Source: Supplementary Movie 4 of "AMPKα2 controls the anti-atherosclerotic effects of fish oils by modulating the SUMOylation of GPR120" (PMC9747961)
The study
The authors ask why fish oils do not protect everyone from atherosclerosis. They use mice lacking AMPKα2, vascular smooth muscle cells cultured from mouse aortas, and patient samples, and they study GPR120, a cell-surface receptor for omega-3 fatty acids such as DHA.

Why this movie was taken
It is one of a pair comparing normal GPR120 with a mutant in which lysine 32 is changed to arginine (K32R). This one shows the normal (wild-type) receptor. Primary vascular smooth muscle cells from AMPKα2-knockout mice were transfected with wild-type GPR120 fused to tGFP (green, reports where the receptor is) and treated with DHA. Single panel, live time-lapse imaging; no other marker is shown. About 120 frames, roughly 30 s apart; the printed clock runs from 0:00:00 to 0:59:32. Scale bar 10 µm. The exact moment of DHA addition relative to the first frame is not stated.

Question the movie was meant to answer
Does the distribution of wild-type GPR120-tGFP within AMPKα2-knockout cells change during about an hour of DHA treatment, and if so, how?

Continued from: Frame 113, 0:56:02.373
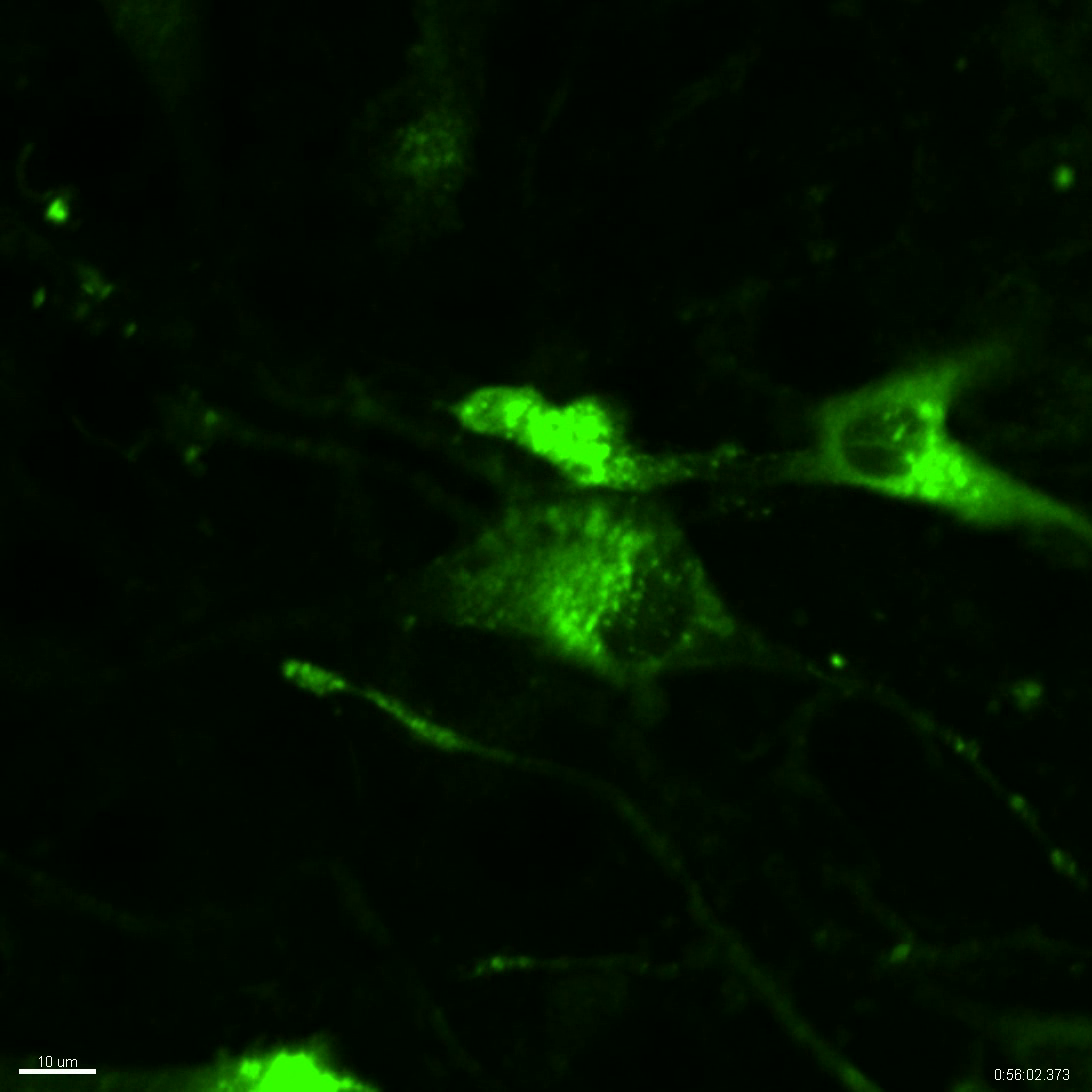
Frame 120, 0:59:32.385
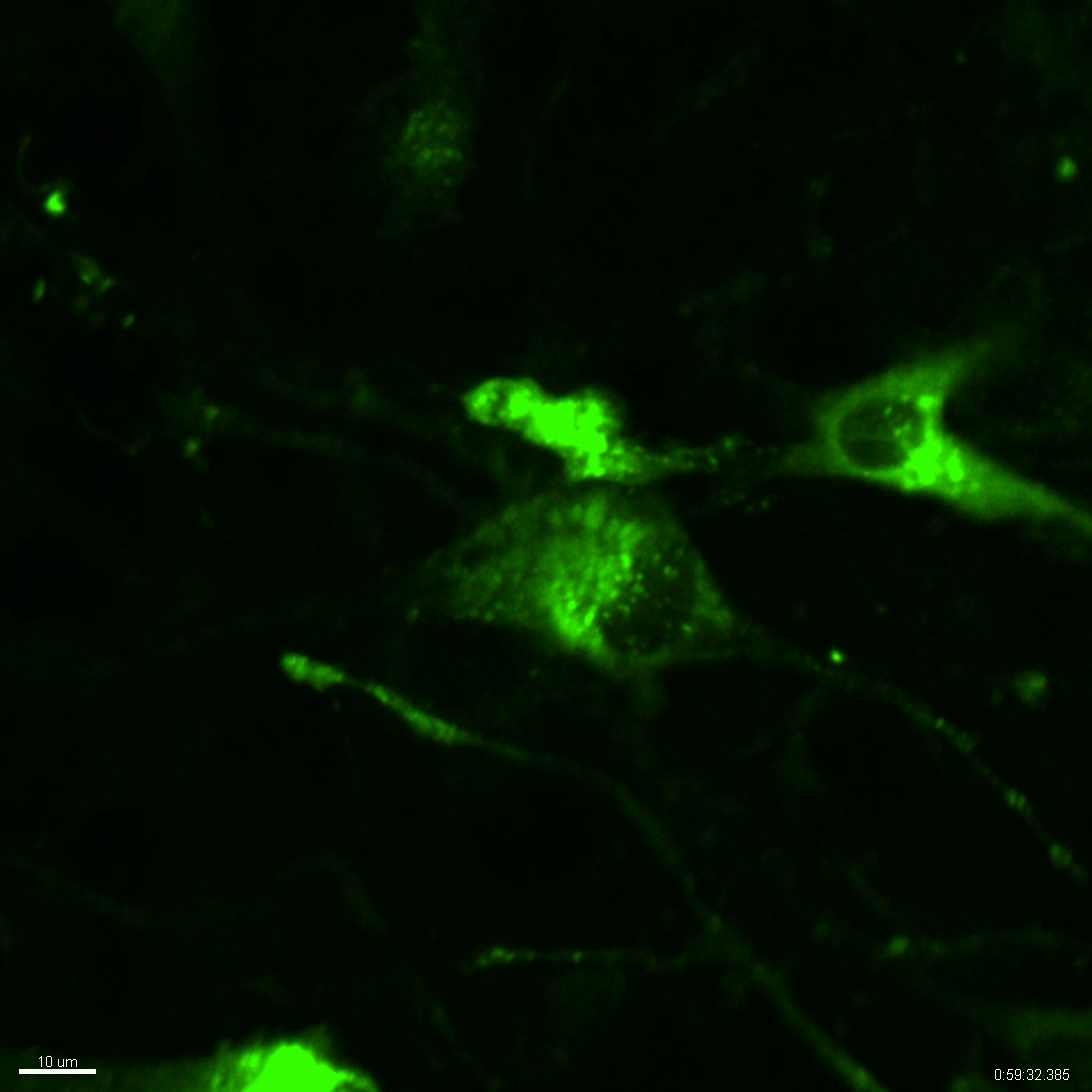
The contracted cell draws in its rear a little further and extends no new process toward the right-hand cell. Relative to its neighbours, the rear lobe withdraws about 1 µm, loses its fine trailing point and stays rounded around a dimmer interior, consistent with released tethers. Receptor puncta persist along the front process, and the gap beyond its knob remains.

In the right-hand cell, the rod over the nucleus separates into distinct spots at about 57.5 minutes, beside a thin line across the nucleus that has been visible since about the half hour, perhaps a nuclear-envelope fold. Separable spots beside a stable line favour vesicles or a beaded tubule for the rod. The central cell keeps its puncta beside the nucleus, slightly streaked.

After about an hour with DHA, wild-type GPR120-tGFP is concentrated in juxtanuclear stores, without a visible surface rim. The largest receptor movement followed one cell's shape change, but both neighbours lost distinct outlying puncta in the first quarter hour and did not regain them. Saturation, focus and uncertain DHA timing leave the cause open, and K32R comparison needs its own movie.

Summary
GPR120 is a fatty acid receptor that normally cycles between the plasma membrane and internal compartments. In these AMPKα2-knockout muscle cells, wild-type GPR120-tGFP began mostly inside: as scattered puncta around a dense cluster in the central cell, as a juxtanuclear patch in the elongated cell, and in the right-hand cell as a juxtanuclear store with more puncta along its arm. Over the first 14 minutes both neighbours of the elongated cell lost distinct outlying puncta and kept receptor beside the nucleus. The right-hand cell's arm lost about a third of its signal between 2.5 and 14 minutes, while signal over its nucleus held.

The largest event was mechanical. From about 8.5 to 20 minutes the elongated cell pulled in its tail at about 4 µm per minute, packing receptor-rich cytoplasm against its nucleus. It rounded up and blebbed by about 25 minutes, turned round near 30, and respread rearward until about 49 as blebs shrank. Its rear had rounded into a lobe by about 56 minutes. Actomyosin contraction and adhesion loss probably drove this.

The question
The movie answers this partly. Receptor becomes more juxtanuclear in the two cells that keep their shape (compare 0:00, 14:02, 59:32), with no return outward and no surface rim. That fits inward trafficking, and one punctum is seen moving inward. Brightness falls everywhere in the first 2.5 minutes, so bleaching or focus contributes then; later loss in the arm cannot be uniform bleaching, but focus or receptor turnover could explain it. The contracting cell's redistribution cannot be read as sorting. A thin, continuous rim is plain by 80 minutes in the paper's movie with the SUMOylation inhibitor ML792 (inhibitor target: PMC8604812), so such rims can be seen in these cells. Intracellular receptor at the start need not mean DHA had acted: transfected GPR120 is mostly internal at rest in adipocytes (PMC12727528). Without organelle markers, an untreated control or a known DHA time, internalization, recycling and degradation cannot be separated, and saturation prevents measurement of total receptor.

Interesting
1. One cell contracts, blebs and partly respreads while its neighbours hold shape. Gq signalling after DHA, light stress or ordinary migration could explain this. A spindle cell in the paired K32R movie also shortens around its nucleus and loses contact at one end, so contraction is not peculiar to the wild-type receptor. The shape change is certain, its cause is not. Vehicle and unilluminated controls, calcium imaging and ROCK inhibition would test it.

2. In the right-hand cell, a receptor punctum travels about 10 µm along the arm to the juxtanuclear store between 20.5 and 24 minutes, about 3 µm per minute. The movement is certain; a dynein-driven endosome is a guess. Rab5 and Rab7 markers, nocodazole and faster imaging would test it.

3. Receptor spots lie over the right-hand nucleus from about 5 minutes. Two or three of them form a short rod that repeatedly resolves and re-forms from about 35 to 57 minutes. They could be endosomes or a beaded tubule above or below the nucleus, or receptor inside it; mobile membranes are favoured with low to moderate confidence. Confocal stacks with lamin, Rab11 and LAMP1 markers would distinguish these. Spots left at the old tail tip may be migrasomes, which form on retraction fibres (PMC9786993).

